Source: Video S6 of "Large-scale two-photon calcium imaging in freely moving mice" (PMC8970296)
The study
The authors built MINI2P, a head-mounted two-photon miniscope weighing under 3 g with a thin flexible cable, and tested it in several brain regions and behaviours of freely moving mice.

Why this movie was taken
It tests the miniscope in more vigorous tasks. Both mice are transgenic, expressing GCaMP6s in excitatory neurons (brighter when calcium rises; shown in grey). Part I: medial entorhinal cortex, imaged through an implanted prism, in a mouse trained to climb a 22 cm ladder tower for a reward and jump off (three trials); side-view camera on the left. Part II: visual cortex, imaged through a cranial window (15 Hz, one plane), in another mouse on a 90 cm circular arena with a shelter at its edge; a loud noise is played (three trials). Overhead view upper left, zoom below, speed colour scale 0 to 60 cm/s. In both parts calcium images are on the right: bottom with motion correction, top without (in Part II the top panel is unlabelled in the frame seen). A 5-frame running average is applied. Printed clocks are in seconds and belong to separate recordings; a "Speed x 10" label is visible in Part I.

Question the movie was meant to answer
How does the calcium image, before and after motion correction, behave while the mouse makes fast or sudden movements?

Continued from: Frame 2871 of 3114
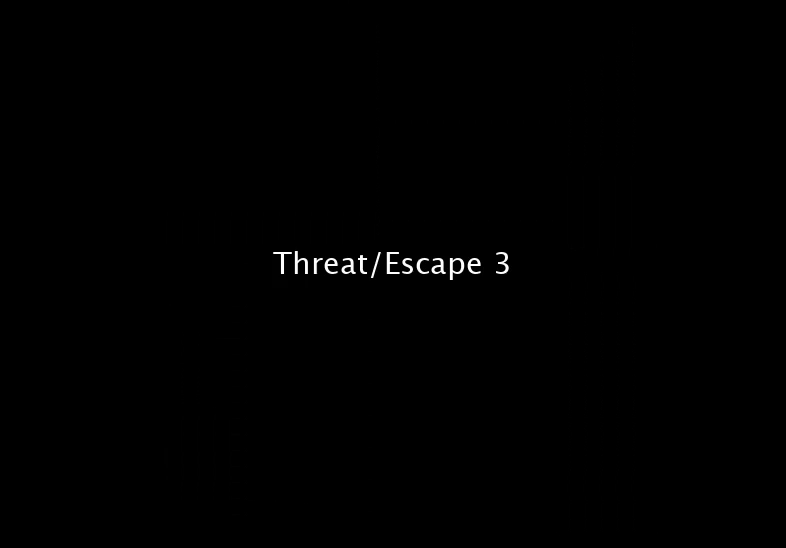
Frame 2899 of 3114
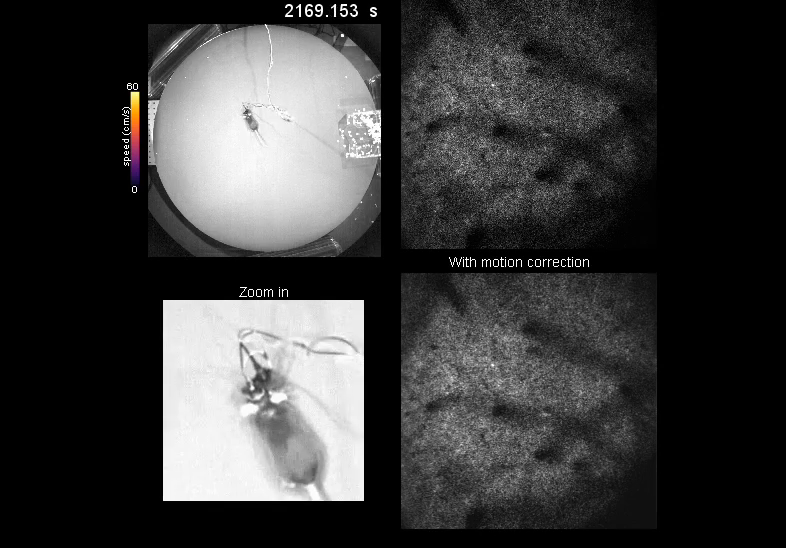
The mouse has come out of cover again, about 69 s after it was last seen turned toward the arena at the shelter, so two harmless alarms have not kept it from venturing out. It now stands near the middle of the arena, its head pointing largely away from the shelter. No running path is drawn, so this is probably the baseline before the third noise, and an escape would once more require a turn.

Visual cortex is back to a faint, even GCaMP6s glow. The central cluster and edge site that flared around the second escape are not bright, which supports reading that burst as transient activity. One weak point beside a vessel shadow is at a site that was lit at the first baseline and dark in between, so it is probably an active cell or process rather than a steadily bright structure. The site at the end of the long vessel shadow, lit at both earlier baselines, is dark; the animal's heading and place differ from those moments.

Vessel shadows keep the same layout with and without correction, so the quiet is unlikely to reflect lost focus.

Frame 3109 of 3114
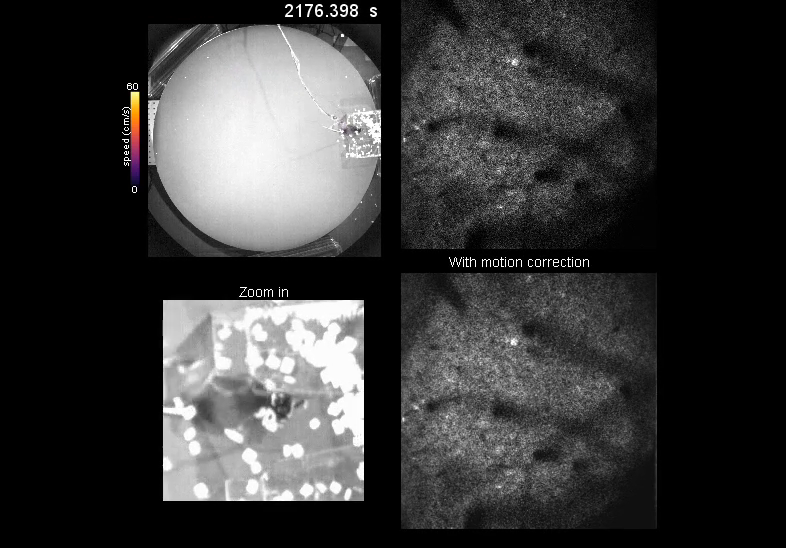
The third noise is again followed by a run to shelter, with no loss of vigour. The mouse faces away at 2172.7 s, has bent sharply round when "Sound" is first shown at about 2173.3 s, and is running by 2173.9 s. The straight run reaches nearly 50 cm/s, similar to both earlier ones, and by 2175.2 s it has slowed at the shelter. At 2176.4 s it is inside, still facing inward.

Visual cortex repeats part of its earlier pattern. An edge cell lights up nearly 3 s before the run, so the noise cannot have started it; it was also bright just before the first turn and during the second. As the animal turns, up to about 90 sites light up, and the burst falls to about 10 before the run ends, as in the second trial. A different edge cell lights up late in this run, as in both others. A site just below the end of the long vessel shadow flares at the turn, as in the first trial but not the second, and here persists in shelter. Similar turns and views could recruit such cells, alongside arousal, running and sound.

Raw images shift by no more than about a tenth of a cell body, so the sprint leaves focus intact.

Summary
Spikes let calcium into excitatory neurons, where GCaMP6s reports it over about a second or longer. In the first mouse, medial entorhinal cortex shifted between sparse and widespread activity from about 336 to 723 s. A burst of about 80 sites appeared on the floor before any climb. Few cells took turns during climbs, and almost none stood out while the mouse sat hunched, probably eating. Broad bursts returned as it explored the platform. Each jump followed one sequence: activity at the edge, a fall during the head-down lean, and a rise at take-off and landing.

In the second mouse, three noises were each followed by a run to shelter at about 45-50 cm/s (at its edge by about 1996.2, 2098.1 and 2175.2 s). Visual cortex was mostly dim in the open and burst broadly around each turn. The turn was already under way before the "Sound" label in the first two trials, and the burst subsided during or before the end of the run. One edge cell lit up late in all three runs, while others took part in only one or two.

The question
Raw images moved little, and correction held the tissue steady. In entorhinal cortex the largest raw shift, about a third of a cell body, came with the slow head-down lean (frames 835-900, 1597-1640, 2113-2209), in the same direction each time. It was gone within about 0.4 s of take-off. Climbing shifted raw images by about a tenth of a cell body or less, and corrected images stayed within about a twentieth throughout. In visual cortex, sprints produced shifts of only about a tenth of a cell body. Cells stayed resolved in flight, after landing (frames 913-925, 1657-1663, 2215-2227) and during runs, so activity changes are probably mostly neural. Two limits remain: the running average spans about 0.35 s, as long as a flight, so impact jitter could be blurred away, and correction cannot undo a small focus shift, which the lean may include.

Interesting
1. In each jump entorhinal activity fell during the lean and rose at take-off. Six sites were bright in all three jumps, with fewer than one expected by chance. Shared place, heading or movement could recruit the same neurons; shared posture could also bring them into focus. I am fairly sure of the sequence, unsure of the cause. Test: vary jump direction, compare leans without jumps, and check focus with a calcium-insensitive fluorophore.

2. Entorhinal cortex showed no more than about three lit sites at nearly every moment of hunched sitting, on three visits and in two headings. Landmarks stayed sharp and one visit had almost no tissue shift, so low firing is more likely than defocus. Moderate to high confidence. Test: offer food at several places, and compare immobility without food.

3. The visual cortex burst followed the turn more closely than running speed, and sites brightened again when the mouse turned at the shelter with no label shown. Head rotation alone drives mouse visual cortex in other work (PMC12541342), but image sweep, arousal and sound remain possible. Moderate confidence in timing, low in cause with three trials. Test: turns without noise, noise without turns, and both in darkness.

